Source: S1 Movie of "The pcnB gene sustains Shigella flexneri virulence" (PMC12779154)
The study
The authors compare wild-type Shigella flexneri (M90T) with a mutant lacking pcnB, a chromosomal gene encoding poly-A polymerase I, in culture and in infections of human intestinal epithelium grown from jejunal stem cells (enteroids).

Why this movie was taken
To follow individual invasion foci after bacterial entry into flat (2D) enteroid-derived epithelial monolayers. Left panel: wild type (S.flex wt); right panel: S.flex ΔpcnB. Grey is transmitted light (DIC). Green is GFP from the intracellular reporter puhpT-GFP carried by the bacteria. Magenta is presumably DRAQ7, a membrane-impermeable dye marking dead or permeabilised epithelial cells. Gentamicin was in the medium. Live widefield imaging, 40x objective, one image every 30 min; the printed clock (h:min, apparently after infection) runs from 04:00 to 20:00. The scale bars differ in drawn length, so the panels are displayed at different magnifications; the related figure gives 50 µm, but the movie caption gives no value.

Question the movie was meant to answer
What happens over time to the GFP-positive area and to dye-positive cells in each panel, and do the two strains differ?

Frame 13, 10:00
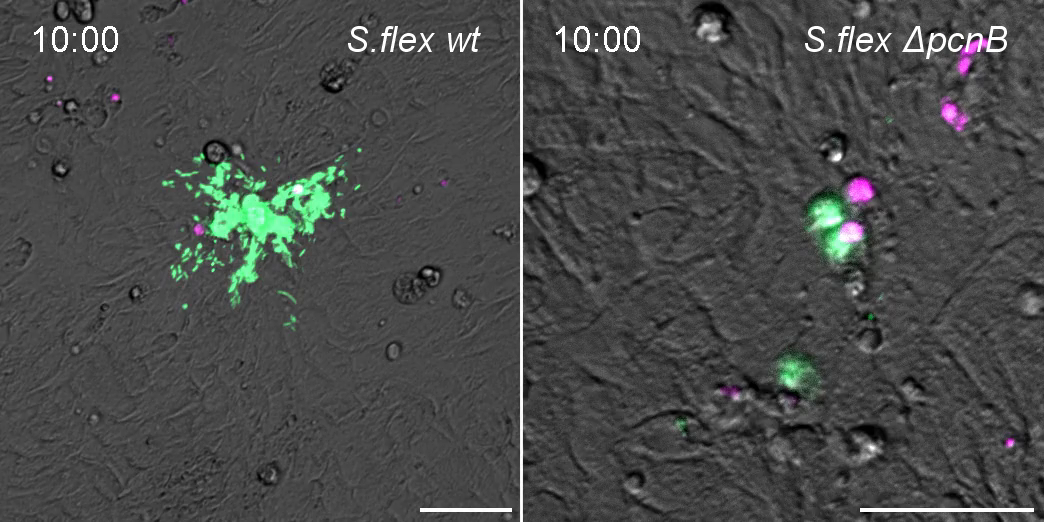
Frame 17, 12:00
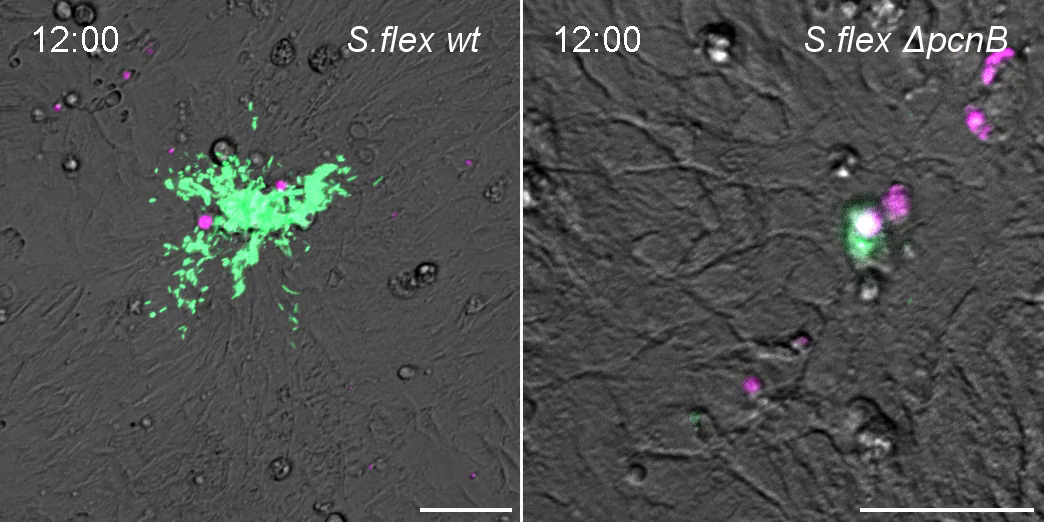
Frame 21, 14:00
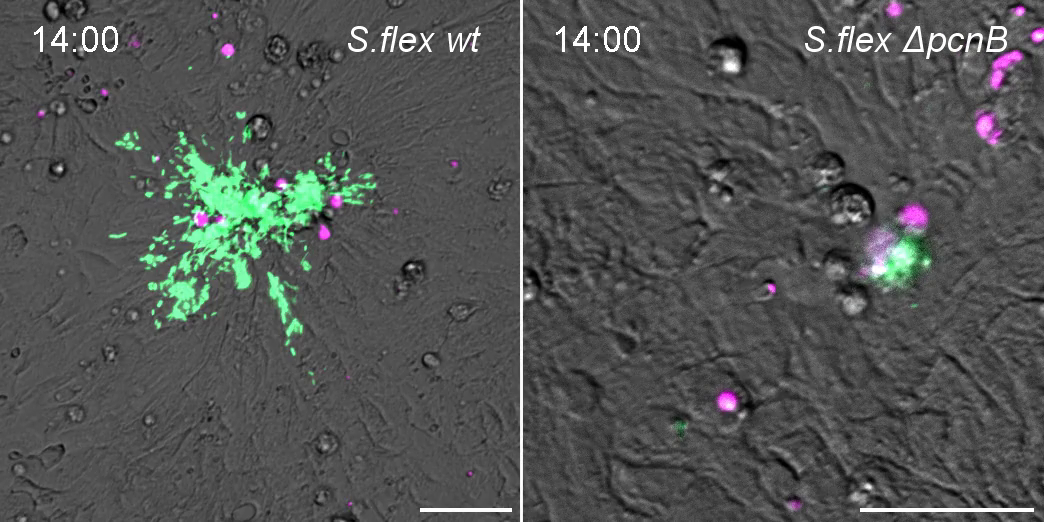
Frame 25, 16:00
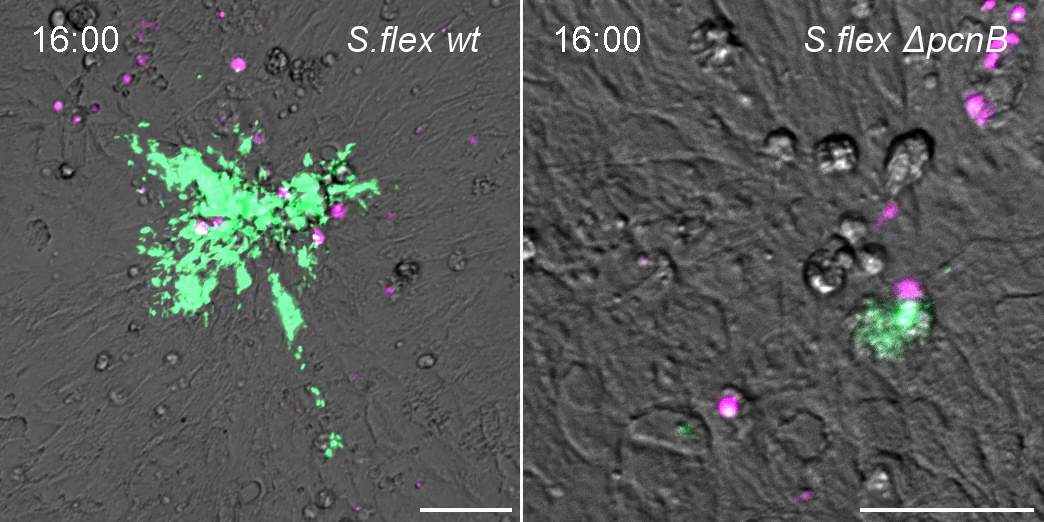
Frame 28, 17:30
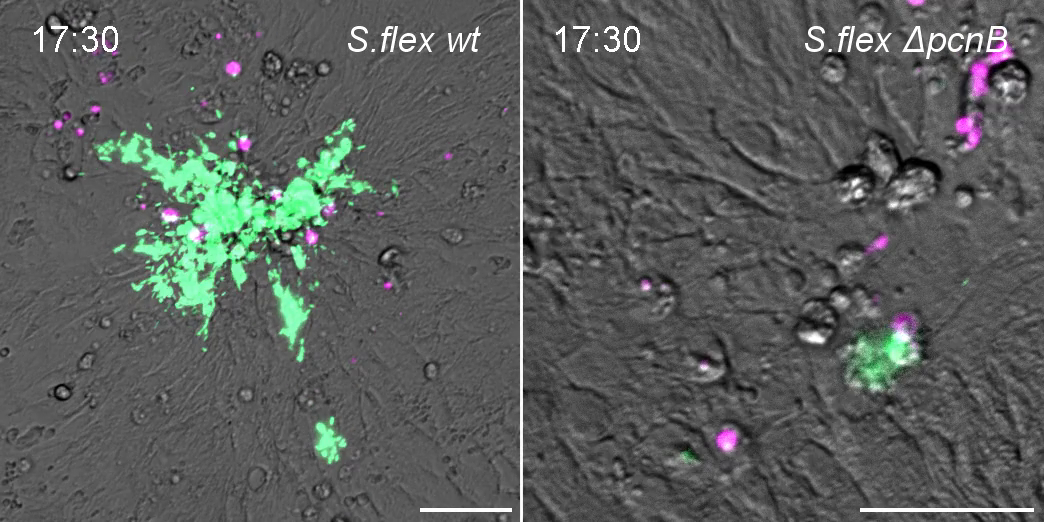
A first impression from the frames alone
Spread along one line by repeated leapfrogging: isolated pioneers land ahead, then the gap fills. Seen: a lone rod lies beyond the border at 08:30. An isolated spot lies well ahead of the column tip at 13:00-13:30, a faint separate group lies further out at 15:00, and loose rods lie beyond the satellite from 18:00. Each time, empty-looking epithelium separates pioneer and mass, and much of it later fills along nearly the same line. Known: long-range pioneers dominate frontiers in Listeria foci. Inference: a few bacteria may cross a cell or more between frames without founding a visible infection on the way, making spread heterogeneous and directional. Carriage over the surface or by a displaced infected cell is also possible.

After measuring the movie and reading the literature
A few Shigella scouts seed spread ahead
In one wild-type infection focus, a few Shigella twice ran ahead of the main mass along one line and multiplied there, and the stretch behind them filled in later; whether they skipped host cells cannot be told.

What could not be tested comes first: this is one focus, imaged every 30 minutes, without labelled membranes or actin. Whether bacteria skipped a host cell is unknown.

The pattern itself is there. On its lower side the wild-type focus advances along one narrow path by two complete cycles, with a third unfinished. At 08:30 a small group appears ahead of the mass. It hardly grows for three hours and then, from 12:00 to 14:30, blooms with roughly a one-hour doubling into the spindle. The space behind it closes afterwards. From 12:00 a rod or two move outward from the spindle, reaching 107-110 um along the path by 15:00. A satellite grows there. The stretch between held rods from 13:00 to 17:00, was blank at 17:30 in the measured box and filled from 18:00.

The leaps are modest. On the path, new positions lie 3-26 um from green in the previous image, and rods were seen inside the gap on the way. Ordinary actin-based movement through one or two cells is sufficient. One 26-um step also allows a long protrusion. Growth of the young satellite and refilling of the gap are too fast for one simple doubling per interval, so more bacteria arrived, or came into focus.

Carriage remains possible. A loose round body lies at the satellite site from 12:30, before any green, and round debris lies in the gap just before it fills. Invasion from the medium is unlikely with gentamicin present. Faint bacteria may be hidden because the display clips blacks.

The line is a success picked after the fact. Of 17 isolated arrivals by 17:30, three of three on the path were densely covered at the end, against three of fourteen elsewhere. Two of the three arrived together; counted once, the difference is not significant (p 0.083). Tissue texture gave no support for guidance by host alignment. The mutant focus had two isolated arrivals and did not expand.

Fig 6A prints this same focus with column and satellite, but the passages read mention only efficient spread. Fig 6D shows two irregular fixed wild-type foci. The nearest paper opened describes rare Listeria pioneers that reach non-adjacent cells and shape the border; the same laboratory showed IcsA dependence here. What is left is a single Shigella example in human enteroid epithelium of a known behaviour.

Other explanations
1. Direct spread over a cell by a long protrusion, as proposed for Listeria: about 15%. For: 26.1-um step in 30 min. Against: 1 such step only; rods were seen inside the gap before it; no protrusion seen.
2. Carriage by a loose round cell, or over the surface: about 13%, raised after a check. For: a round refractile body is at the satellite site from 12:30; rods lie on both sides of it at 15:00-16:00; round debris then lies in the gap at 17:00-17:30, just before that gap fills at 18:00. Against: it carried no visible green before the rods arrived, and rods approach it in order from the column.
3. Faint bacteria hidden by clipping, focus or reporter delay: about 7%. For: blacks clipped, epifluorescence. Against: single rods peak at 64-106, gap maximum 8 at 17:30.
4. Independent invasion from the medium: about 5%. For: isolated arrivals occur elsewhere. Against: gentamicin; ordered arrivals along one line.
Direction: cannot tell. Tissue texture had low coherence (0.13) and no match to the path (136 v 73 degrees) before arrival, which counts against host alignment, though radial streaks are visible by eye. One lucky founder is enough.

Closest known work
Nearest, opened in passages: PMC6363384, Listeria in MDCK cells. Same: rare pioneers, irregular border, a bacterium reaching a non-adjacent cell 15-20 um off in under 30 min and replicating, gentamicin present; also cites vaccinia skipping cells. Differs: other species, cell line, many foci, 5-min imaging. Left as new: one Shigella example in human enteroid epithelium, with a gap seen occupied, emptied and refilled.
PMC12239579 (opened in passages): same lab and assay; IcsA and OspC3 needed for lateral expansion; no pioneers in the passages seen, its movies not seen.
PMC7179946 (opened in passages): IcsA-dependent Shigella spread from M cells to enterocytes; no long-range pioneers in the passages seen.
PMC12165337, PMC8903249, PMC8853559 (abstracts only): protrusion and vacuole steps that could explain pauses.
Eight searches showed no Shigella pioneer paper.

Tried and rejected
Drift as cause of the gaps: rejected. Hidden continuous green: nothing above 8 at 17:30, limited by clipping. Host alignment: low coherence, no match. Every pioneer founds a dense patch: rejected, 3 of 14 off the path. Strength of the on-path excess: survives three thresholds but not merging of simultaneous arrivals (p 0.083). My first dismissal of carriage by the round body was too strong and is withdrawn. Counting host cells crossed: not possible, borders unclear. Division against immigration: not separable.

